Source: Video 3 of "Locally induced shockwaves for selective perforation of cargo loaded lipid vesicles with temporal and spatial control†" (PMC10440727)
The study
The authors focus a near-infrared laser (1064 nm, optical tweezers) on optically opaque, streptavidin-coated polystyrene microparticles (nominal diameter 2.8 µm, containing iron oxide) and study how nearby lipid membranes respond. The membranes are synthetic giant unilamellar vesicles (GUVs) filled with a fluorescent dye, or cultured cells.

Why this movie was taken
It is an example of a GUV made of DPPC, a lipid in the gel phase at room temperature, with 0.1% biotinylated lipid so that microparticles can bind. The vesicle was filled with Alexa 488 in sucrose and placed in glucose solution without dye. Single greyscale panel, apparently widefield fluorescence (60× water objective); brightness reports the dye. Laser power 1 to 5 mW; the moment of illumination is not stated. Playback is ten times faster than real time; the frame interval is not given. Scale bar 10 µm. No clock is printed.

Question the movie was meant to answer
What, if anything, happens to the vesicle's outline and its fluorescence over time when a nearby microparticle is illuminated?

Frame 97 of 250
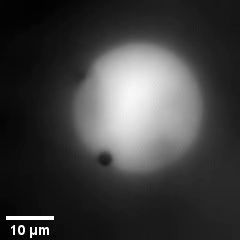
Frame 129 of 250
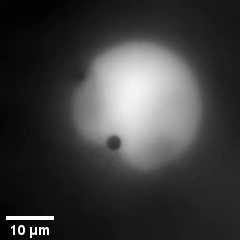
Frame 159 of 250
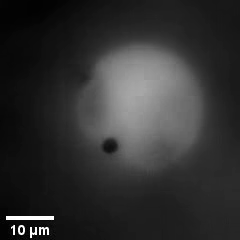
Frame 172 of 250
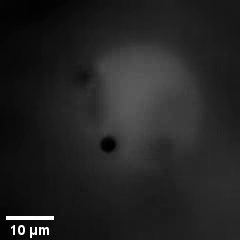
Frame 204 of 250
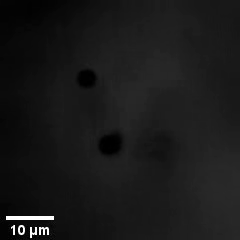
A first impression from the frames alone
Intermediate leak stage between denting and failure. Seen: after the dent forms, the lumen fades at about 0.4-0.7% per frame, roughly ten times the earlier 0.05%, for some 25 frames before the fast loss. Inference: a small defect may form in the bent or heated membrane and later enlarge, as in delayed fracture under sustained load. Two distinct leak rates in one vesicle would suggest stepwise failure rather than one melting event. A change in lumen thickness as the dent deepens could also dim the signal.

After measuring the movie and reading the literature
One dented vesicle fades slowly before leaking fast
In the one dented vesicle filmed, the dye signal fades slowly for about 13 seconds while a laser-driven bead sits in the dent, then falls about nine times faster from the moment the bead springs back; the slow fading is probably a small leak, but escaping dye was not seen.

This movie follows one stiff, gel-phase DPPC vesicle filled with dye and touched by a light-absorbing bead. The intermediate fading rate that the first reader saw is real in this vesicle (1 of 1). That it is a leak is likely but not proven: depth-free dye concentration cannot be measured here, and dye escaping during the slow stage was looked for and not found. The expected signal was too small for that search to decide.

Whole-field fluorescence falls by 0.04 to 0.09% per frame before the dent, by 0.54 to 0.73% in frames 129-153, and by 6.0% afterwards. A free fit breaks at frames 128 and 155. By comparison with Fig. 3b, a frame is about half a second, so the stage lasts about 13 s (inferred).

The stage has two halves. Until about frame 139 the bead is still settling and the left side fades several times faster than the right, so shape or tilt contributes. From 139 to 152 every interior sector fades at 0.61-0.78% per frame, the outline is flat, the edge is equally sharp and the background is steady. That is what falling dye concentration predicts. When the dent relaxes, the lost brightness does not fully return, although up to about 7% could be hidden by the fast loss. I put true dye loss in the second half at about 0.75.

The switch to fast loss is abrupt and coincides with the bead springing back about 1.8 µm and the outline rebounding. Smooth enlargement of one defect fits this less well than a hole unplugged by the bead, a tear, or a change in the laser. The laser record is not given, so these remain untested. With the paper's formula, the effective pore grows from about 20 to about 60 nm radius.

Neither of two undented vesicles shows such a stage (0 of 2). Whether other dented vesicles do is unknown.

The paper prints this vesicle as an example of bending, skips the interval, and says DPPC release follows a simple exponential. Fig. 1e includes a point near this vesicle's size and fast-stage pore size, perhaps this same vesicle. Gradual loss before abrupt loss is already described in fluid vesicles under electric tension (PMC12768252), and lasting cracks in gel-phase vesicles. What remains new is one dented, gel-phase example whose switch is timed to bead recoil. It merits repeating with a laser log and confocal sections.

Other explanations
1. Lumen depth, shape or tilt. For: explains 121-129 (top arc brightens as the dent forms) and part of 129-139 (left-right difference). Against, for 139-153: flat outline and equal loss in all sectors. Brightness does not return when the dent relaxes: the fast line extended back gives 0.823 at frame 154 against 0.772 observed and 0.774 at 155 against 0.754, so up to about 7% recovery is allowed but not the full 14%. This assumes the fast stage was exponential from its start. About 0.12.
2. Focus or lifting of the vesicle by radiation pressure, which the supplement says can lift bead and GUV. Against: edges equally sharp and whole-field flux falls. About 0.05.
3. Lamp drift or faster bleaching. Against: background steady; no brightening to match stronger excitation. About 0.04.
4. Heat dimming of the dye. Against: heat crosses this vesicle in milliseconds, so a ramp over seconds is unexpected (established physics; not tested here). About 0.04.
(1-4 compete with leak for the slow stage; leak 0.75.)
For the step at 154-156:
5. Renewed or changed laser illumination. For: bead jump plus leak is the paper's standard event, and Fig. 1c shows re-illumination. Against: Fig. 3b marks one laser time. About 0.3.
6. Bead was plugging a hole, or tore the membrane on leaving. For: timing; authors propose obstruction by the particle. About 0.45.
7. One defect growing on its own, freeing the bead afterwards. For: slow rate rises 0.54 to 0.73 %/frame. Against: the ninefold jump is abrupt. About 0.25.
Local DPPC melting could feed any of these; untested.

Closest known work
Nearest: PMC12768252 (opened, passages): fluid DOPG/DOPC vesicles in an electric field lose calcein gradually before the rapid drop at rupture, read as early localized leakage. Same slow-then-fast kinetics; differs in lipid phase, stress, and rupture of the whole vesicle. Left as new: slow-then-fast fading in one gel-phase vesicle held in a bead dent, with the switch timed to bead recoil.
PMC10440727 (opened): the source; same movie and method, incomplete leak in Fig. 1c, no slow-then-fast stage reported.
PMC13062984 (opened): 1480 nm laser on magnetic beads inside DOPC vesicles; heat-driven fissures and bursts after seconds of irradiation; no two-rate leak shown, fluid membrane.
PMC5859178 (opened, passages): gel-phase DPPC vesicles show cracks, buckling and lasting permeability after electric pulses; no dent or stepwise leak.
PMC12415194 (search listing only): graded versus all-or-none peptide leakage.

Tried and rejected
Judged unlikely for 139-153: focus loss (edge sharpness), lamp drift (background), ordinary bleaching (earlier rates), projected-area change (outline), a shadow local to the bead (equal loss in all sectors). Not rejected for 129-139: shape or tilt, because the loss is uneven there.
Went against or gave no support: no plume outside in the slow stage; fast-line extrapolation leaves room for up to about 7% recovery of brightness; the pre-dent rate had already doubled during bead creep (0.042 to 0.094 %/frame), so the baseline is not perfectly flat; no stage in the two undented vesicles.
The smooth-growth account is disfavoured but not excluded by the abrupt break at 154-156. The jump at frames 197-198, where several beads change sharpness together, looks like a focus or position change and was not used. Searches found no direct match; non-open literature was not covered.

